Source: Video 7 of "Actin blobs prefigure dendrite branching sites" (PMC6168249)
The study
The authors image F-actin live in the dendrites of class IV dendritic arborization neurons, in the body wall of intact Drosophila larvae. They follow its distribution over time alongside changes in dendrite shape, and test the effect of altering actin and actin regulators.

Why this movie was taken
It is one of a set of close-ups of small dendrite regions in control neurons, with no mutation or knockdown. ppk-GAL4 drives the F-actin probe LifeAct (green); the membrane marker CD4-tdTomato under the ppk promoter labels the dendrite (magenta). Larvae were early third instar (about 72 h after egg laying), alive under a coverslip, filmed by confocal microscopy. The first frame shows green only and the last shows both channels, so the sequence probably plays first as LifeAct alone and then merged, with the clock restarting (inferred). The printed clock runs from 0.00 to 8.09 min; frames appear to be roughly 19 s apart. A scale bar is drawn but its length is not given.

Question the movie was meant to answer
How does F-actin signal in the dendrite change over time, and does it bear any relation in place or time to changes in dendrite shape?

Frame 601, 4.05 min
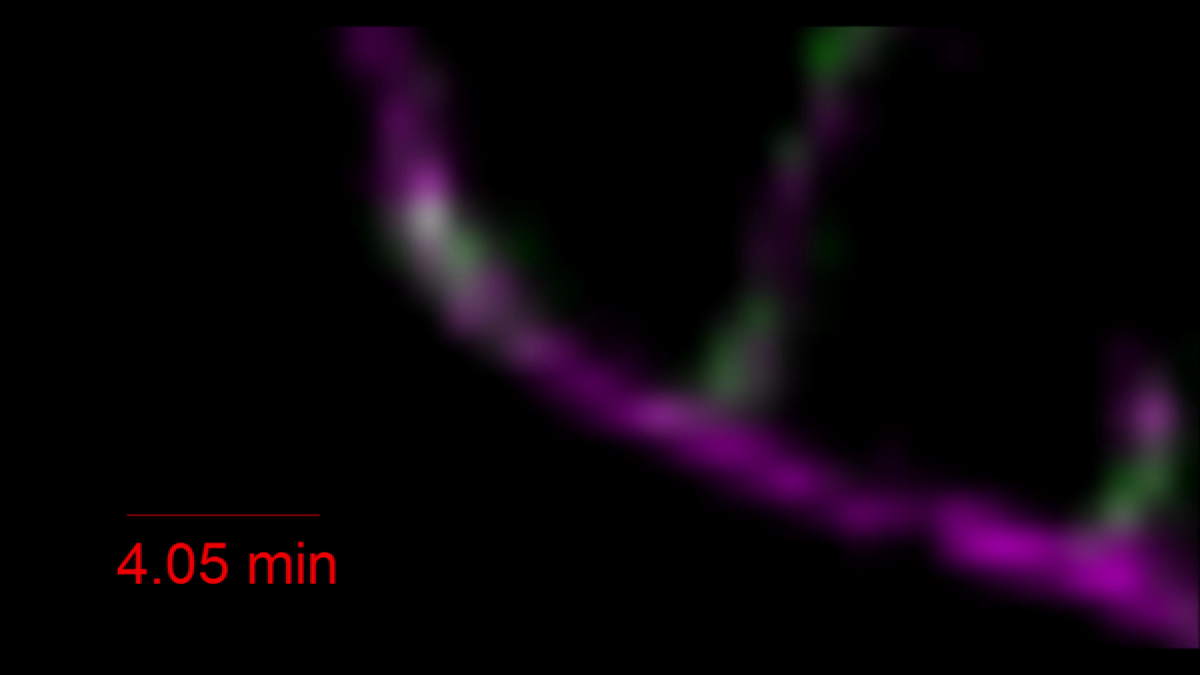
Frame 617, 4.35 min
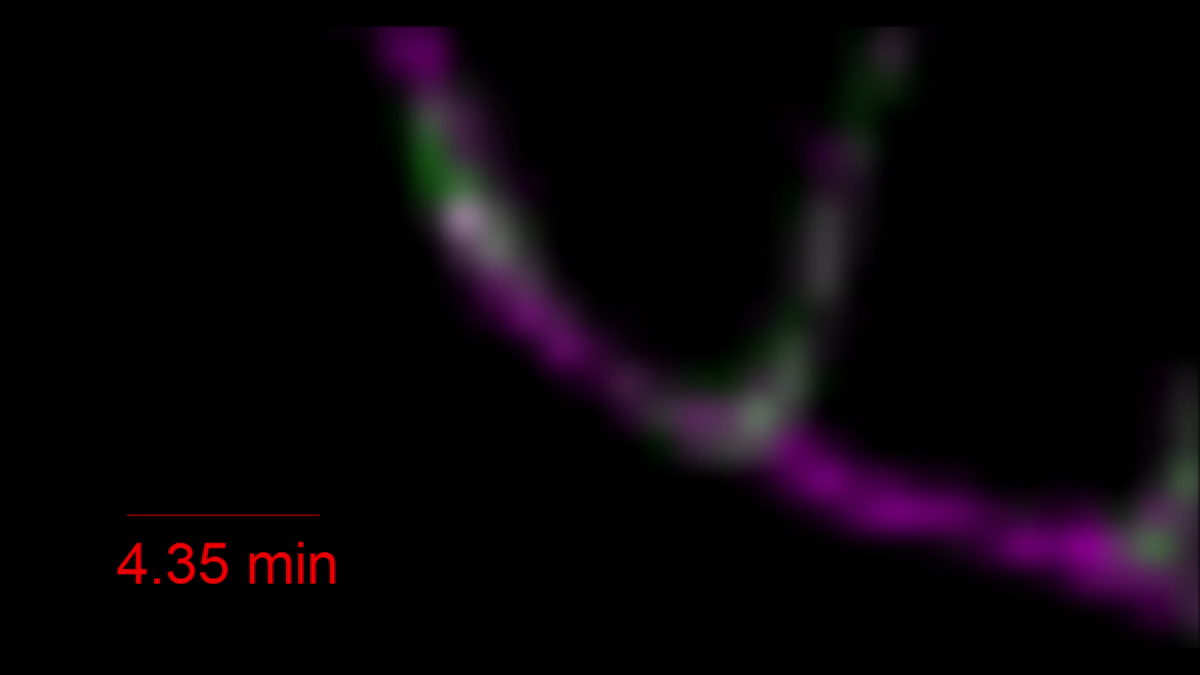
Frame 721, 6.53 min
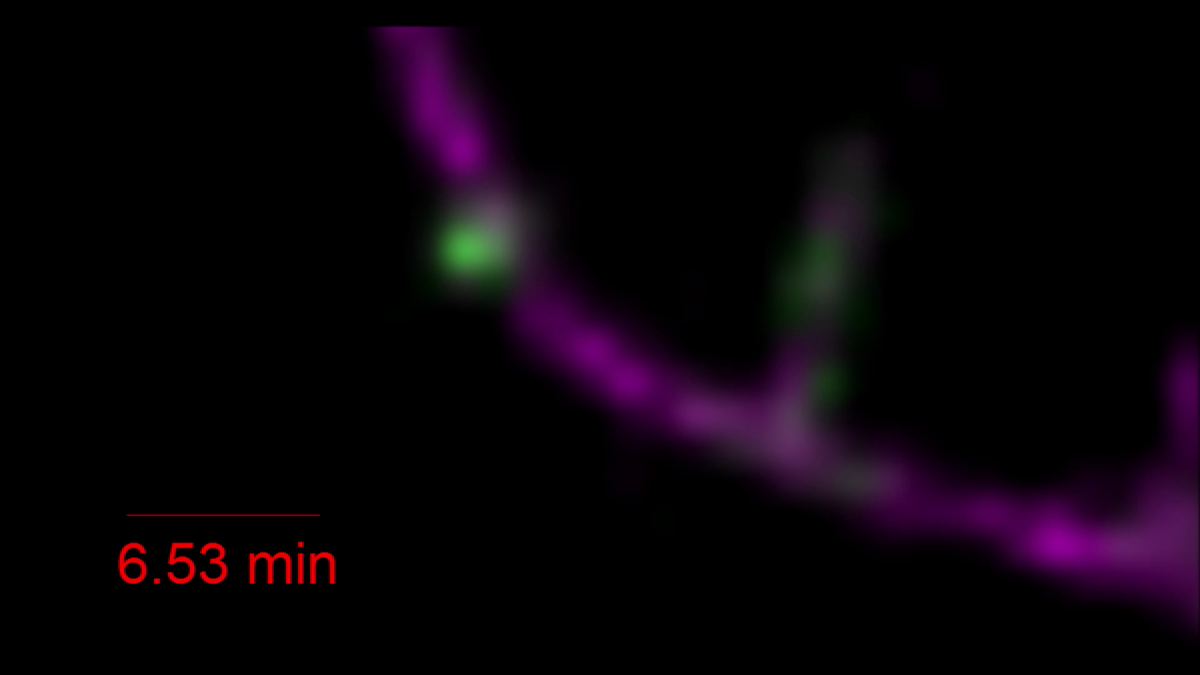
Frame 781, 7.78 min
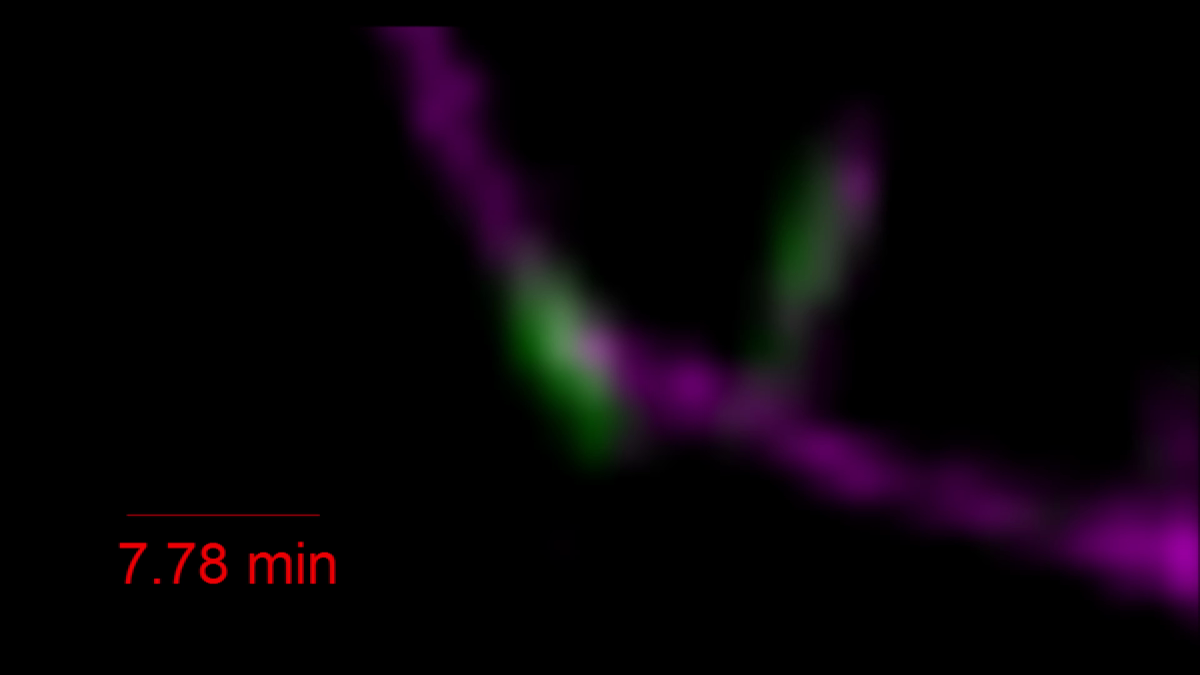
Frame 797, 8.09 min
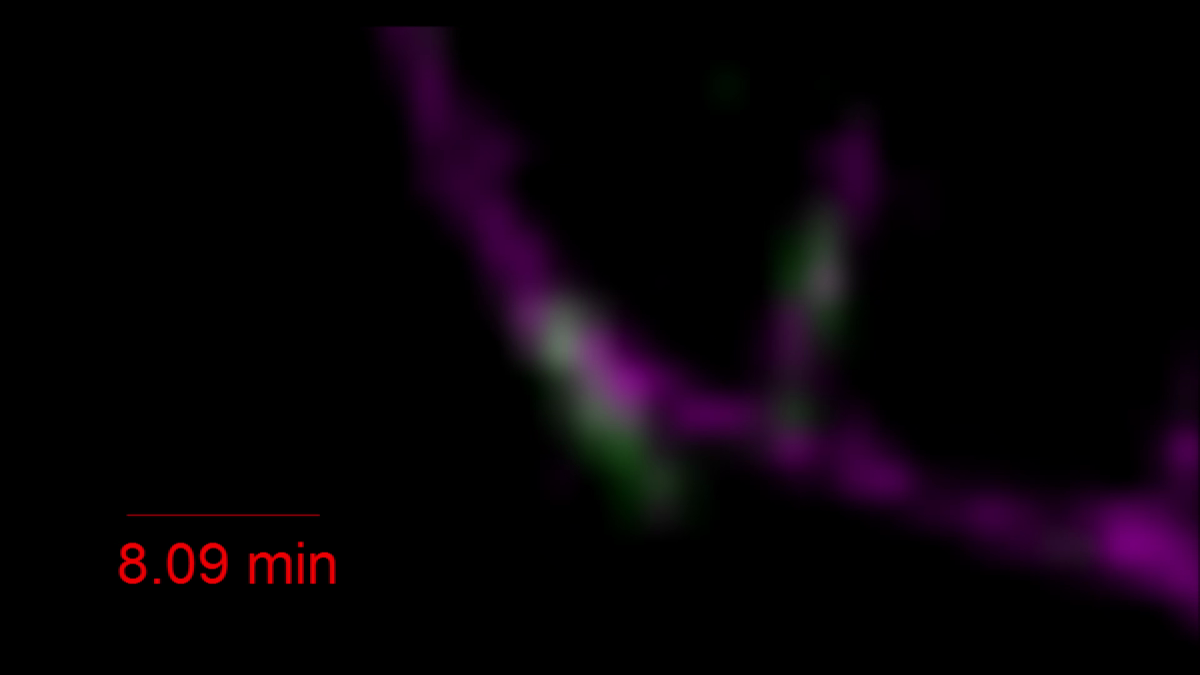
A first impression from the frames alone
A travelling F-actin pool rounds up, stops, and a probable new branch emerges from it. Seen: the pool moves along the parent at 7.15 min and rounds up across the parent's width at 7.47 min. At 7.78 min it stretches off the parent as a rod, and by 8.09 min the tip is farther out while the dense base stays put. CD4-tdTomato is faint along the rod but continuous with the parent. Established: preformed F-actin pools that precede new branches are described in these neurons (PMC12516318). Inference: compaction and pausing may be the permissive step. The same pool's densest part lay at about the same distance from the junction at 5.59 min, as an elongated patch, and nothing emerged.

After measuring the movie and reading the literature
Moving actin pool marks a new dendrite branch
A travelling pool of actin bulges off the side of a nerve-cell branch and probably starts a new branch, an event the paper itself already shows; whether rounding up and pausing makes it happen is untested, and the few examples are mixed.

In the dendrites of these larval sensory neurons, F-actin gathers into pools that travel along the shaft, and the source paper's claim is that pools which stall mark where new branches will form. The first reader picked the last minute of one such case and proposed that rounding up and pausing is the step that lets the branch out. That idea needs many pools, faster membrane imaging and perturbation; none can be had from these files, so cause is untested.

The outgrowth is real in this one event. Outside the parent's edge, LifeAct rises from 25.9 at 7.47 min to 67.7 and 72.0 in the last two frames, and membrane from 7.9 to 26.5 and 32.6. One earlier membrane value at the window edge is as high (24.1), so the stronger evidence is the stretched membrane images: a nub, then a longer spur, joined to the parent. With two frames and no depth, a lasting branch is inferred.

The pool travelled, its centre going from 4.36 to 3.29 µm from the side branch between 6.53 and 7.47 min. No pause precedes the rod: the brightest point holds still only after it is out. Against that reading, the pool's net shift from 3.43 to 6.84 min is just 0.2 µm, so the authors' looser 'stall' is fair. It is widest at 7.47, by 3 px, but rounder at 6.53 (1.2 against 1.6), when no lasting branch followed; whether 6.53 is an aborted bud or a distortion cannot be told.

Adding Videos 6, 8 and 9, actin lay at the site beforehand in all. The pool was compact in the frame before the rod in 2 of 4 events (Videos 8 and 9) and not in Videos 6 and 7. Compact pools in Videos 7, 8 and 9 also occurred without an outgrowth in the next frame. Width rose slightly in 3 of 4, which favours the reader, though the widened frame may already be the bud, as in Video 8. My first Video 8 figures were clipped by the mask and are corrected. Four events cannot decide it.

The paper already presents this event in Fig. 2B and the Video 7 legend, with the new dendrite at 7.45 min; the spur is first clear to me one time point later. It also quantifies pausing: 24% of stalled blobs branch, 50% when stalled over a minute. It says blobs can be rounded or elongated but I found no test of shape. A later study in the same neurons finds pre-formed blobs before about half of new branches. What is left is a weak, untested idea about shape.

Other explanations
1) Compaction or widening plus pausing is a permissive step: about 12%. For: widest just before outgrowth in 3 of 4 events by small margins; compact in 2 of 4. Against: compact frames in Videos 7, 8 and 9 (6.53 and 7.15; 9.07; 1.51 min) that were not followed by outgrowth in the next frame, Video 6 elongated, and no pause in Video 7 before the rod. 2) Another process crossing the parent or coming into focus: about 7%. For: no z information in the file, membrane faint. Against: nub joined to the parent, longer one frame later. 3) Larval motion between channels shifting green off the parent: about 5% for the rod. For: the channels are often slightly offset, and at 6.53 min green lies 0.31 µm off axis with the parent locally distorted. Against: the membrane channel has its own spur at 7.78 and 8.09. 4) The round off-axis pool at 6.53 min is an aborted bud: one frame, cannot tell. If so, that frame would not count against rival 1.

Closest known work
Nearest: PMC6168249 (opened, the source): the same event in the same movie, and stalling already quantified as preceding branching; only blob shape is not tested. PMC12516318 (opened, passages): class IV neurons at second instar; about half of new branches come from pre-formed blobs that move in and half from de novo puncta; LifeAct around initiation and Spire dependence measured; no compaction step in the passages read. PMC8534399 (opened by keyword only): review citing the source and, in its reference list, a study of transient Arp2/3 at branch sites (Stürner 2019) that I did not read. PMC4381785 (abstract only): actin patches that seed dendritic filopodia. PMC6168268 (commentary) not available. Left as new: only the untested shape idea.

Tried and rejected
Corrected on re-check: my first Video 8 ratios came from a mask that cut off the pool's lower edge; re-measured with a box that marks clipping, 10.96 min changed from 1.78 to 1.25, which favours compaction. Video 8's drop to an elongated shape at 9.45 min (5.04) falls to 1.85 at a higher threshold in a dim frame, so its size is not relied on. My earlier claim that the Video 6 pool moved about 80 px in its last interval is dropped: earlier Video 6 masks are clipped, the signal is dim (60) and then bright (213), and that frame fits local brightening or stalling, as the legend says, just as well. A kymograph without junction alignment was too jittery. Video 7 frames before 3.43 min were not used for pool shape. Video 3 was dropped as a test.

